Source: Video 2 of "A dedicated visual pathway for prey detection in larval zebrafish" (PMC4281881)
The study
The authors record tail movements of head-fixed zebrafish larvae shown artificial or live prey, image calcium in the axons of retinal ganglion cells (the output neurons of the retina) where they end in brain regions called arborization fields (AFs), and test the role of these regions in behavior.

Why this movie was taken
To record from these axons with natural prey, live paramecia swimming in the dish. The larva (Ath5:Gal4, UAS:GCaMP6s; 7 or 8 days old) is held in agarose, cut away in front of the eyes and around the tail. GCaMP6s, a calcium sensor, is in retinal ganglion cell axons. Confocal imaging, one field, 3.3 frames per second; 100 frames, so about 30 s if none were dropped. Pseudocolor is given as the ratio of ΔF/F with paramecia to without; blue appears to be low and red high, but no color bar, scale bar or clock is printed. The paper measures AF7 and AF9 in this type of recording; neither is labelled in the frames. It is unsure whether all frames are from the period with paramecia.

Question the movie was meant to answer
Does calcium activity in retinal ganglion cell axons change when paramecia are present, and if so where and when?

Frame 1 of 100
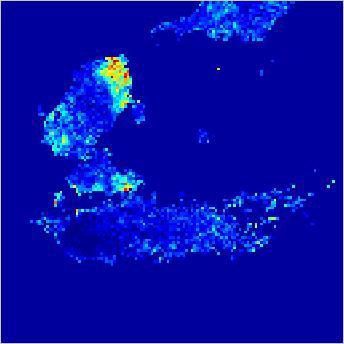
The axons of retinal ganglion cells carry the retina's output across the midline to the opposite side of the brain, where they branch in separate arborization fields: AF10, the optic tectum, and smaller pretectal and thalamic fields such as AF7 and AF9. Different ganglion cell types end in different fields, so each field receives a different selection of visual features. Spikes reaching these terminals open voltage-gated calcium channels, and GCaMP6s reports the calcium that triggers transmitter release, outlasting the spikes by about a second or more. A swimming paramecium is a small, moving spot, and the experiment asks which terminals it drives.

Activity is already uneven across the axons. Terminals packed along one edge of the oval neuropil have the highest signal, with a weaker patch at its opposite end, while the axons between them stay low. A smaller adjoining neuropil holds another compact active spot, and the long band of axons beside it is mostly quiet. Neighbouring pixels rising together suggest a local group of coactive terminals; lone bright pixels at sparse margins are probably ratio noise. Perhaps a paramecium is crossing the matching part of the visual field, but one frame cannot separate a prey response from spontaneous or sustained activity, nor do I assign AF7 or AF9 yet.

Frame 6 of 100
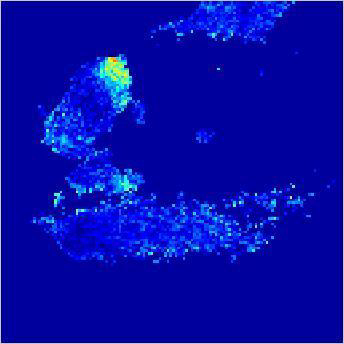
Calcium is falling in the terminals that were already active, and no new group of axons has clearly switched on in these roughly 1.5 s. The packed edge of the oval neuropil dims but remains the most active site. The patch at its opposite end, the spot in the smaller neuropil and the neuropil cut off by the field's edge all weaken over the same time.

Probably these ganglion cells fired before or around the start and are now spiking less, so pumps and exchangers clear calcium while GCaMP6s slowly releases it. The edge's persistence suggests either a larger initial load or some continued firing. The long axon band does not join the decline: most of it holds steady or rises a little, and its end beneath the smaller neuropil, the dimmest tissue at the start, climbs steadily toward the level of the rest. That opposite change argues against bleaching or a field-wide fall over this interval. The climb is too slow and smooth for a burst of spikes and more likely a return to baseline. Activity fades in place rather than shifting along the terminals, so nothing here yet traces a prey's path across a visual map.

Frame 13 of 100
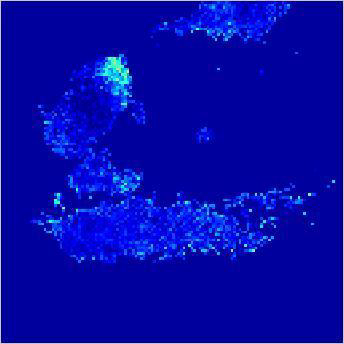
Calcium keeps falling in the terminals active at the start over these roughly 2 s. The packed edge of the oval neuropil holds for a frame or so, then declines steadily to a middling level, its most active core shrinking in place. The patch at the opposite end sinks toward its quiet neighbours, and the spot in the smaller neuropil fades to a weak remnant. Only in the last frame does something new appear: calcium in the cut-off neuropil turns slightly upward after falling with the rest, perhaps the first sign of renewed firing, though one small step could be noise.

The smooth fall elsewhere fits calcium clearance plus slow GCaMP6s decay after firing has dropped. The edge is still raised more than 3 s into the movie, so some ganglion cells may still be spiking weakly. Shared timing at these sites suggests a common visual event ending, or the same axons branching into more than one field; this view cannot separate them.

The long band's dim end finishes its slow rise within about a second and then levels off near the rest of the band, as expected if it was returning to baseline.

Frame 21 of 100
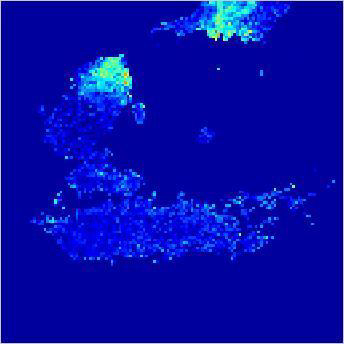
A new volley of ganglion cell firing begins. Calcium jumps within a frame or two in terminals of the neuropil cut off by the field's edge, which had been fading, and stays high for about 2 s, so these axons are probably still spiking. The oval neuropil's active edge stops declining at nearly the same moment and climbs slowly. Its response broadens later: adjoining, formerly low terminals rise only a little at first, then step up together in the last frame, about 2 s after the cut-off neuropil switched on. A tiny neighbouring cluster may rise with them, but the change is barely above its noise.

Calcium does not diffuse between axons, so the broadening probably means that neighbouring ganglion cells are being recruited, as a moving paramecium would do in a retinotopic field. Stronger drive to overlapping arbors could look similar. The edge and the cut-off neuropil turning upward together fits a shared stimulus, while the abrupt jump in one and slow recruitment in the other fit prey motion or different response properties.

The oval's opposite end and the smaller neuropil's spot keep fading, which weakens my earlier idea of shared axons or one common event. The long band stays quiet, so the drive is selective, not a global arousal or light change.

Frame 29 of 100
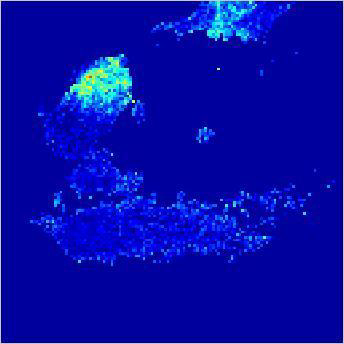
Ganglion cell firing continues in the oval neuropil, and the most active terminals shift across its active end. Over about 2.4 s, the strongest calcium moves from the edge that led the volley to terminals on the opposite flank. These climb in two steps: a quick rise in the first 0.6 s, a pause with a slight dip of about a second, then a steep rise in the last two frames. The pause and second climb imply at least two bouts of spiking there. The original edge eases only slightly, and slow GCaMP6s decay would leave such a trailing signal where firing has weakened. This sequence fits a paramecium crossing neighbouring receptive fields in a coarse visual map, though cell types with different response delays could produce it too; the prey itself is not visible here.

The cut-off neuropil declines gradually, probably because its axons are firing less while the oval's remain driven. The two fields therefore do not simply share one time course. The oval's far end, the smaller neuropil and the long band stay low, so recruitment remains local. A small isolated cluster, well away from the oval, drifts upward during the volley and may hold a few axons driven by the same stimulus; the tiny cluster beside the oval gains little more.

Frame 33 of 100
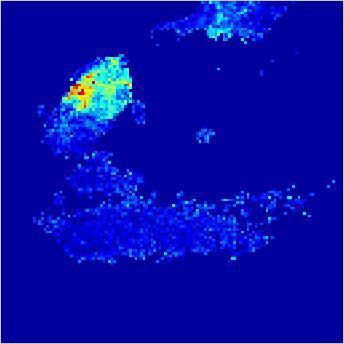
Ganglion cells ending along the flank that recently took the lead in the oval neuropil are now driven harder, and recruitment is moving toward the neuropil's quiet far end. Over about 1.2 s, calcium in these terminals climbs to its highest level since the volley began, and the peak slides along the flank. In the last frame, previously low terminals just beyond it rise in a single step, while the edge that led the volley stays at a middling level.

A rise within 0.3 s implies new spiking in those axons, since slow indicator decay cannot produce it. This strengthens the idea of a moving object crossing neighbouring receptive fields, although one frame of slight tissue movement could also raise the ratio there, so the spread must persist.

The cut-off neuropil keeps fading, so the two fields now diverge clearly. The smaller neuropil and long band stay low, leaving the drive confined to the oval.

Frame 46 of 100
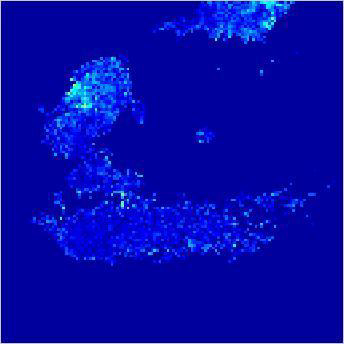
The oval neuropil's volley reaches its height and then ends, while small groups of ganglion cells ending elsewhere become active. The step of recruitment beyond the leading flank was real: calcium in the oval's middle keeps climbing for about 0.6 s, to roughly two thirds of the flank's peak. Terminals at the far end crest at the same time but only weakly. The flank gains for one more frame, and then all these sites fall together over about 3 s, with time constants near 3.6 s. The edge that started the volley also fades, though it stays somewhat raised. The pace fits calcium clearance and slow GCaMP6s decay after firing drops.

In the cut-off neuropil, calcium jumps just under 2 s into the interval in terminals farther from the oval, not those that led the earlier volley. It peaks about a second later and then stays close to that level. Around the same time, a compact cluster where the smaller neuropil meets the long band also rises, peaks briefly and remains raised for about 2 s. These axons must be newly spiking, so the drive is no longer confined to the oval. Perhaps a paramecium has entered other receptive fields, but spontaneous firing remains possible. Most of the long band stays quiet.

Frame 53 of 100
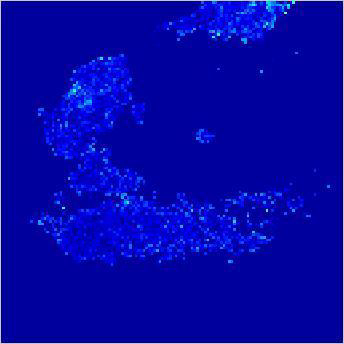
Ganglion cell drive is subsiding at every active site over these roughly 2 s, and no new group of axons switches on. In the oval neuropil, calcium in the flank that last led the volley falls to a small remnant, and the far end drops back to about the level of its neighbours. The remnant shrinks in place, as expected if firing has largely stopped and the last calcium is being cleared while GCaMP6s decays slowly.

In the cut-off neuropil, the late-rising terminals farthest from the oval lose signal gradually from frame to frame, more slowly than the oval's flank but at about the rate at which this neuropil's own first response faded. Clearance after firing has ended is therefore enough to explain the lingering signal, though weak spiking could hide in it. That response was weaker than the earlier volley, with no sign of spreading to neighbours.

The cluster where the smaller neuropil meets the long band flickers and loses most of what remained above the neighbouring band. A burst in the previous interval, followed by slow decay and ratio noise at a sparse margin, could account for this without continued firing. Its fixed position gives no hint of a moving prey. The long band stays quiet.

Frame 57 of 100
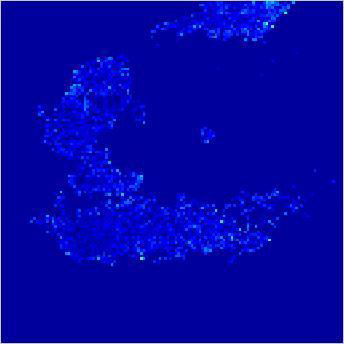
Most of the imaged ganglion cell axons are now close to quiet, and no new volley starts in this roughly 1.2 s. In the oval neuropil, the last flank remnant fades to a few weakly raised terminals, as expected if calcium is still being cleared and GCaMP6s is slowly unbinding it after firing has ended.

The cut-off neuropil's terminals farthest from the oval are now the most raised site. They hold nearly level with slight fluctuation, but they stay on the same slow decline they have followed since their peak. Leftover calcium and slow indicator release are therefore enough to explain them, and a low rate of spiking cannot be told apart from that tail.

The cluster where the smaller neuropil meets the long band breaks up into scattered, flickering pixels close to the level of the neighbouring band. The smaller neuropil's nearby tip rises and falls from frame to frame, too inconsistently to count as recruitment. The long band shows no coordinated response.

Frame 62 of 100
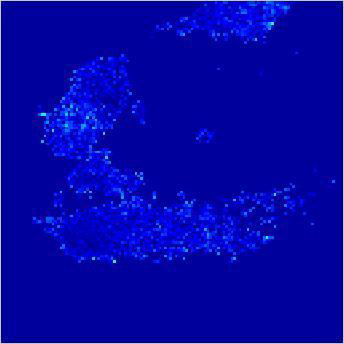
Ganglion cells ending in the middle and far half of the oval neuropil probably begin a new burst, after more than a second in which the oval was nearly silent. The last remnant on its flank fades into the background first. Then, in the final frame, calcium rises in one step across a broad group of terminals. Many of them belong to the zone recruited late in the main volley, beyond the flank that led it at its height. Many neighbouring pixels rise together, unlike the scattered flicker before, so ratio noise is unlikely. A rise within 0.3 s points to fresh spiking; a brief tissue shift remains possible until the signal persists, although the other neuropils do not step with it.

Because the quiet gap separates this rise from the earlier volley, it looks like a new drive rather than continued spread. Since many of these terminals answered before, the same ganglion cells are probably being driven again, perhaps by prey back in their part of the visual field; another cell type ending in the same place cannot be excluded.

The cut-off neuropil's weak signal continues to ease, so its axons do not join in. The smaller neuropil and long band only flicker, keeping the onset local.

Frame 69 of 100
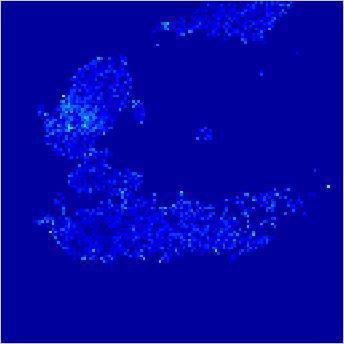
The new burst in the oval neuropil is real: ganglion cell terminals from its middle into its far half stay active for these roughly 2 s, too long for a brief tissue shift. After holding level for a frame, calcium climbs again over about 0.9 s and concentrates in a compact group nearer the oval's middle. It then eases slowly over the last second without returning to baseline. This second climb suggests further spiking rather than the tail of one brief burst, since slow GCaMP6s decay alone would only fall; the later easing fits that decay.

The response is weaker than the main volley and stays largely in place after concentrating, so it gives no clear trace of a moving object. A small or distant paramecium, a brief pass through a few receptive fields, or spontaneous firing could all produce it.

The rest of the oval, apart from a slight rise on the adjoining flank, and the cut-off neuropil show no sustained rise. The long band's end beneath the smaller neuropil brightens very slightly late in the interval, too weakly to count as a response. A flicker where the smaller neuropil meets the band does not last, so the drive remains confined to this group of terminals.

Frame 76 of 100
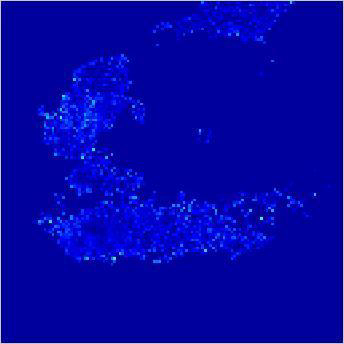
The second burst in the oval neuropil ends, returning nearly all the imaged ganglion cell axons to low activity over about 2 s. The compact group of terminals pauses in its decline for one frame, then falls clearly within the next frame and more slowly afterward. The pause is no larger than the frame-to-frame noise, so it need not mean more spikes. A faint, patchy excess remains across the oval's middle and far half, consistent with leftover calcium and slow GCaMP6s decay, though weak firing could also sustain it.

The signal fades in place without passing to neighbouring terminals, so unlike the main volley this burst ends with no trace of a moving object.

In the long band, the end beneath the smaller neuropil brightens slightly and smoothly while the oval fades, reaching its highest level of the past several seconds by the middle of the interval and then holding it. Many neighbouring pixels share the change, so it is not single-pixel flicker, but it is small and lacks the abrupt onset of the oval's bursts. Weak, gradually recruited firing is possible; a slow drift of the local baseline or focus could look the same. The smaller and cut-off neuropils stay quiet.

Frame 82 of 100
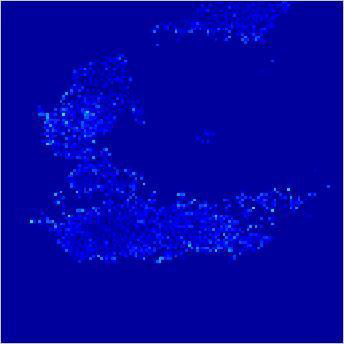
The ganglion cell axons stay close to quiet over these roughly 1.8 s, and no new volley starts in any field. The one departure in the oval neuropil is in its middle and far half, where a faint, patchy excess of calcium neither clears steadily nor grows. It brightens slightly early on, dips within a frame, then remains a little above the neighbouring terminals. A few axons there may still be spiking at a low rate, but ratio noise or a small baseline offset could look the same, because the fluctuations are barely larger than flicker.

The slight, smooth brightening at the end of the long band eases back over about a second and a half. It was therefore transient, but its slow rise and fall do not separate weak firing from a passing shift in baseline or focus. The smaller and cut-off neuropils show only scattered single-pixel changes. If paramecia are still present, they are not driving these axons strongly now, so any prey response would be intermittent rather than a constant elevation.

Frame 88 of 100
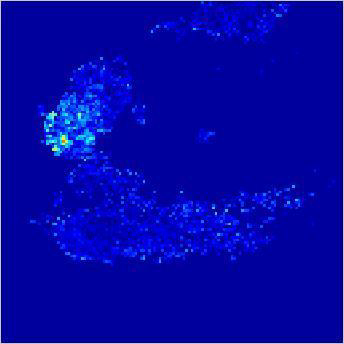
Ganglion cells ending in the far half of the oval neuropil probably start a third burst, after about 1.5 s more of near silence. Calcium there hovers around its faint excess with hardly any ramp, then jumps within one frame (about 0.3 s) across a broad group of terminals, most strongly in a small core toward the end beside the smaller neuropil. No other neuropil changes in the same frame, so fresh, nearly synchronous spiking fits better than a shift of the whole tissue, though the signal still has to persist.

The area overlaps the terminals of the second burst, so some of the same axons, or neighbours sharing their visual preferences, are probably being driven again. The core and the far end around it are additions: they took little part in the second burst and only a weak part in the main volley. Prey in their receptive fields could do this, as could a spontaneous burst. The broad onset shows no sweep, but one frame is too coarse to exclude a fast one.

The oval's other half, the smaller and cut-off neuropils and the long band stay low, so the drive is local. The return of activity supports intermittent rather than constant drive.

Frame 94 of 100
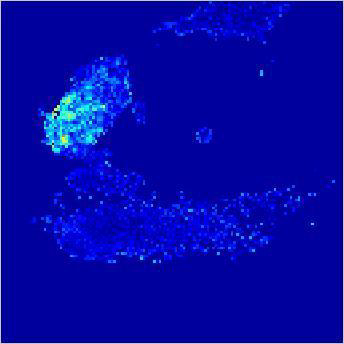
The third burst is real and stronger than the second across the oval neuropil's far half. Ganglion cell terminals there gain more calcium for about 0.6 s after the onset, including a group along the outer flank, and the response broadens toward the oval's middle. Most of these terminals then ease by roughly 15 to 20% over the next 1.2 s. The continued climb means spiking went on past the first frame; the slow fall needs no further firing, since GCaMP6s decayed about as slowly after the main volley. The small core holds its level longer, so its axons may fire on, and eases clearly only in the last frame.

In that same frame, terminals in the oval's other half, which carried the main volley, rise together in one step. If this lasts, new axons are being recruited in roughly the reverse direction to the main volley's spread, as prey crossing the same receptive fields the other way might do. Delayed responses of another cell type, or a tissue shift, remain possible.

The smaller and cut-off neuropils and the long band only flicker, so even a stronger burst stays confined to the oval, arguing against a global arousal or light change.

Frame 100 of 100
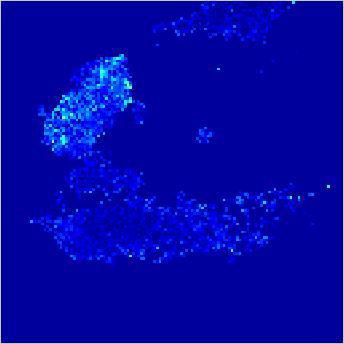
Ganglion cell drive is moving out of the oval neuropil's far half while recruitment of its other half proves real. Calcium in the far half falls steadily over about 1.8 s to a patchy middling level, and the small core declines with it, as expected when firing has dropped and GCaMP6s decays. In the other half, calcium keeps climbing for several frames after its step, along the edge that was most active when the movie began, and the tip is still rising at the end. This outlasts a brief tissue shift and implies new spiking there, weaker than in the main volley. The balance of activity thus passes from the far half back toward the tip. The order fits prey crossing the same receptive fields the other way, though a slower cell type could also explain it.

The smaller and cut-off neuropils and the long band stay quiet. Other work links AF7 to small, prey-like spots: cutting the retinal axons that leave AF7 for the tectum weakens tectal responses to small dots [PMC7550190]. The oval is possibly AF7, but nothing here identifies it. Over the whole movie, drive is intermittent and mostly local to the oval, but linking it to paramecia needs prey positions and prey-free recordings.

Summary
Retinal ganglion cells carry visual features to separate arborization fields, where spikes open calcium channels at their terminals. GCaMP6s reports that calcium with a slow decay, here mostly about 3-6 s. Activity already present at the start, strongest at one edge of the oval neuropil, faded over about 4 s. The main volley began at about 4 s with an abrupt rise in the cut-off neuropil; the oval's edge turned upward at nearly the same time, and broad recruitment in the oval followed from about 6 s. Over about 6-10 s the oval's strongest calcium moved from the leading edge to the opposite flank, then recruitment stepped into the middle and, weakly, the far end. All of this peaked near 10 s and mostly cleared by 17 s. A separate set of terminals in the cut-off neuropil had a weak response that began near 11.5 s, peaked at 13 s and decayed slowly, and a small cluster where the smaller neuropil meets the long band was briefly raised at the same time. A weaker burst followed in the oval's middle and far half (about 18.5-22 s). A third, stronger burst began in the far half near 26 s, and terminals in the other half joined at about 28 s, with the tip still rising at the end at 30 s. The long band showed no bursts, only small, slow changes at one end. The drive was therefore local and intermittent, probably reflecting which receptive fields were stimulated.

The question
The movie answers partly. Calcium in the axons clearly changes, mainly in the oval neuropil: it is high in frame 1, strong again in frames 21-46, low at frame 57, raised in frames 62-69, low at frame 76 and raised in frames 88-100. The cut-off neuropil joins in the main volley and responds again weakly from frame 39, while the long band shows no burst. If the ratio display works as described, these rises exceed prey-free activity, which favours a response to paramecia. The movie shows neither prey positions nor a separate prey-free period, so it cannot prove that prey caused any burst. The quiet fields also drift slowly downward over the 30 s, so slow, small changes deserve less trust than the abrupt, local rises. The oval may be AF7, but this view alone does not establish it.

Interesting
1. Recruitment in the oval runs from the leading half toward the far half in frames 21-35, and in the opposite order in frames 88-100. This could mean a coarse visual map within one small field. Confidence is low to moderate, because cell types with different delays could mimic it. Sweeping a single small spot in both directions while imaging faster would test it.

2. The cut-off neuropil switches on abruptly just as the oval's edge starts a slow rise, about 2 s before broad recruitment in the oval. It fades while the oval is still climbing (frames 21-33) and stays out of the oval's later bursts. Its axons may come from other ganglion cell types or view another part of space. Confidence is moderate that the time courses differ, low on why. Mapping receptive fields and tracing single axons would separate these explanations.

3. The long band stays without bursts during strong oval activity, although its end beneath the smaller neuropil rises slowly in frames 1-9 and slightly in frames 65-77. It may contain passing axons, terminals tuned to other features, or sparse responses hidden by noise; the slow changes could also be baseline or focus drift. Confidence is moderate in the lack of bursts, low on the cause. Large, small and whole-field stimuli, imaged at several depths with anatomical labelling, would test this.

